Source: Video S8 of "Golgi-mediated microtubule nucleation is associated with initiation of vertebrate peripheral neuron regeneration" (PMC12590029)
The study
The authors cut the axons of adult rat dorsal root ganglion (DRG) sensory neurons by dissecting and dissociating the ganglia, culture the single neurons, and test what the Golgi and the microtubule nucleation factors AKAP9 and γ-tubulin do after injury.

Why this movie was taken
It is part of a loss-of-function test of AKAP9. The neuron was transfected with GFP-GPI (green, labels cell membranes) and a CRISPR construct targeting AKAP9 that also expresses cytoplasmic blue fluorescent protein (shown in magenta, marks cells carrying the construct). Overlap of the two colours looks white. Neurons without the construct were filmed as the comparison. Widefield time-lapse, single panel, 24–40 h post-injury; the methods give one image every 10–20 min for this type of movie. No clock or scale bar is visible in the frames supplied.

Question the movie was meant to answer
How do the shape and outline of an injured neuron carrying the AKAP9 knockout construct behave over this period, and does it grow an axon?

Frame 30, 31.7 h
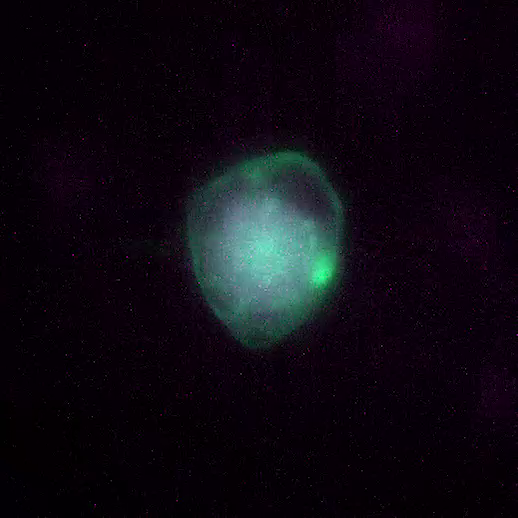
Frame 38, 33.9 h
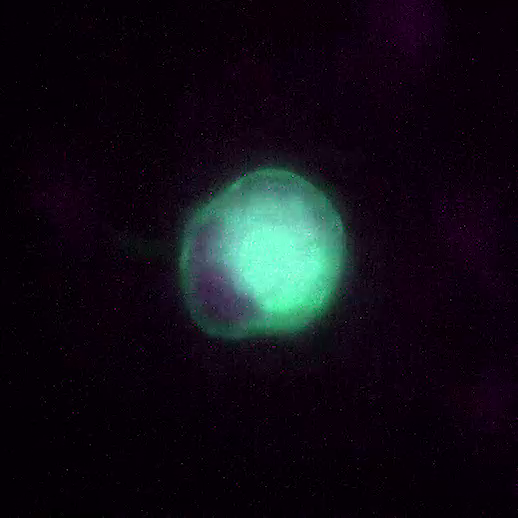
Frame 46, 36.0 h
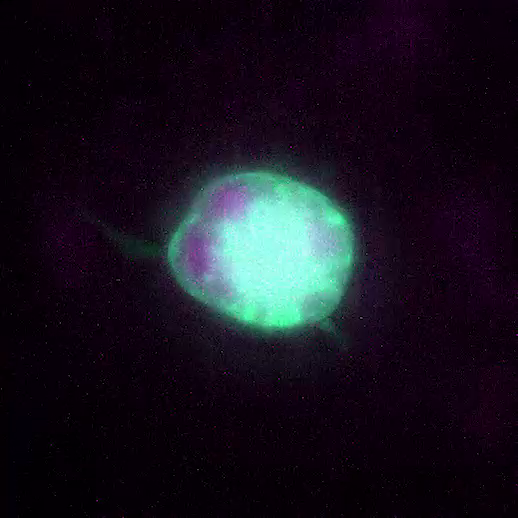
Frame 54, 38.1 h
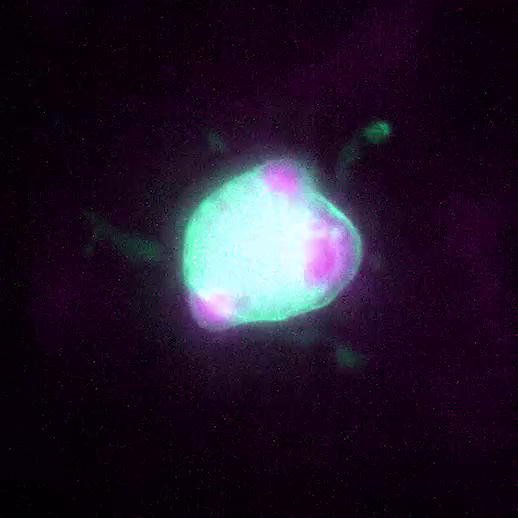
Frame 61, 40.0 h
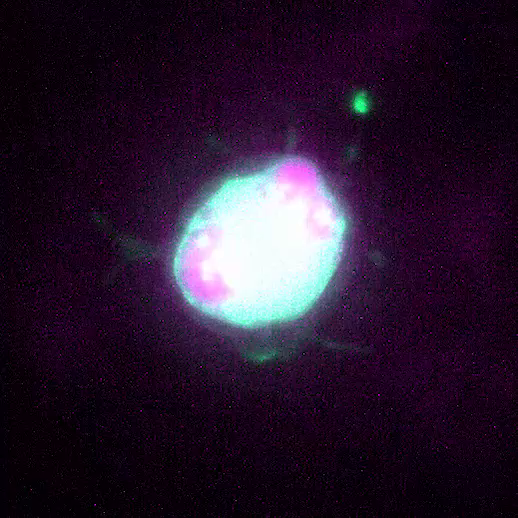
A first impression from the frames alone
GFP-GPI-poor lobes may circulate around the soma with one net handedness for hours. Seen: the main BFP-containing, GFP-GPI-poor region can be placed successively around the soma, clockwise as displayed. It lies on one flank at 31.2-33.1 h, on the far side from there at 33.6-34.4 h, beside the oldest process at 34.9-35.7 h, past it at 36.3 h, and on the opposite flank at 37.1-37.6 h. A smaller lobe later passes the oldest process in the same sense (38.4-39.5 h). The process bases do not rotate. The link at 33.1-33.6 h is weak because one lobe fades while another grows, and one lobe slid the other way near 38.1-38.7 h. Established: circus movements of blebs occur in some dissociated cells, and actin cortices can be chiral. Inference: a slow travelling wave of cortical weakening and repair, with a directional bias, may run for hours in an injured neuron. This extends the notes, which linked only shorter segments.

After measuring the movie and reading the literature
Bulges slide around an injured nerve cell
In one filmed nerve cell body out of six films measured, clear bulges of cytoplasm slid slowly around the edge for hours, mostly clockwise on screen, but some went the other way, so a one-handed rotation is not shown.

What fails comes first. The first reader's single lobe with one handedness is not upheld. The lobe on the right fades at frame 35; the one that takes over at frames 36-37 lies where a counter-clockwise limb had arrived (outline track -108 degrees, frames 31-37). Of 11 outline tracks over 45 degrees, 7 run clockwise and 4 counter-clockwise (p=0.55). For frames 28-61 block-wise p ranges from 0.03 to 0.18 with signal and centring. Wave-spectrum asymmetry looked strong (0.40-0.60), but the nearly static S10 and S1 films score 0.37-0.56, so it cannot count as evidence.

What is there is still odd. The soma is rounded and makes only short processes. Its centre is packed with bright internal GFP-GPI; at the edge lie clear lobes that hold cytoplasmic BFP, lack internal GFP and bulge outwards under a thin GFP-GPI rim. They look like large blebs of organelle-poor cytoplasm. Kymographs show them sliding along the edge over successive frames while process bases stay still. From 31 to 33 h a lobe slides from top to right; from about 34 to 38 h another travels from bottom-left over the top to the right; later a smaller one passes the oldest process. These run clockwise on screen. Others run the opposite way at frames 42-45 and 54-56, and one stalls on the right for about two hours. The net is clockwise, 0.5 to 1.3 turns in about nine hours. Track lengths only just exceed those from shuffled frames, so independent blebs sampled every 16 minutes remain possible.

In 0 of 5 other films was there comparable movement. One control, S1, has a small clockwise drift of 42-56 degrees in 16 hours; the rest have mixed signs. These comparisons are weakened by saturated GFP and by fixed processes that lock the outline. Lobes also occur in controls and sit nearly still in the 48-64 h knockout cell, so no knockout effect is supported.

The cause is untested: there is no cortex marker, inhibitor, fast imaging or verified image orientation. The passages read of the paper do not mention the lobes, and the figures seen (1, 4, 5, S4) show stills only. The nearest paper opened reports vigorous contractions of non-adhering cells without microtubules. What remains new is slow, two-way lobe travel on one adult sensory neuron soma. Filming every few seconds with an actin or myosin marker, in many cells, would decide.

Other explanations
1. Independent blebs arising and collapsing, with 16-min sampling producing apparent motion or aliasing of fast motion: about 0.25. For: replacement at f35-37, near-shuffled track lengths, large steps. Against: smooth f28-34 and f52-61 runs. The deciding test, imaging in seconds, cannot be run.
2. Organelle mass rolling inside a fixed shell: about 0.1. For: inner green texture also shifts CW (+134, +122, +120, +32 deg by segment), though this is coupled to lobe position through the mask centre. Against: simultaneous lobes moving in opposite senses; rim GFP puncta do not follow the main lobe at f42-50, by eye.
3. Eccentric nucleus: about 0.03. Against: two or three lobes at once that deform the outline. A round dark disc in Video S7 may be a nucleus.
4. Drift, focus or display artefact: about 0.02; process bases stay fixed.
5. AKAP9 loss as upstream cause: untested and not exclusive of the above. Against: the other knockout film (S10) and the gatastatin film (S5) do not circulate, lobes occur in controls (S1, S7), and loss of AKAP9 was not verified in this cell.

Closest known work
Nearest opened: PMC2705188 (passages): non-adhering cells contract vigorously when microtubules are depolymerised, through RhoA; its references include shape oscillations after cortical breakage. Same: rounded, poorly attached cells with an active surface. Differs: cell lines and drug; no hours-long sideways drift in the passages read.
PMC3863412 (passages): isolated Xenopus germ cells with bleb-like protrusions and shape fluctuations; no circus movement in the passages returned.
Not opened, search openings only: PMC3305346 (curvature waves on non-adherent Dictyostelium at about 35 um/min), PMC3914813 (protrusions travelling along the cell perimeter), PMC10985548 (cortical travelling waves in mast cells).
Circus movements of dissociated embryonic cells are a memory lead, not tested. Left as new: slow lobe travel over hours on an adult sensory neuron soma, in one cell. No match found in searches, which cover only titles and abstracts of open papers.

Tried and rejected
One lobe making a continuous turn: rejected, the 33.1-33.6 h link joins two lobes. Consistent handedness: not supported (7 of 11 outline tracks CW, p=0.55). FFT asymmetry as evidence of handedness: dropped, because nearly static films S10 and S1 score 0.37-0.56. Rigid soma rotation: disfavoured by lobes moving oppositely; the inner-texture test is not independent of the lobes. Stage drift: rejected by fixed process bases. Simple bootstrap and sign counts: replaced by block tests because frames are autocorrelated. Knockout effect: not supported, S10 does not circulate.

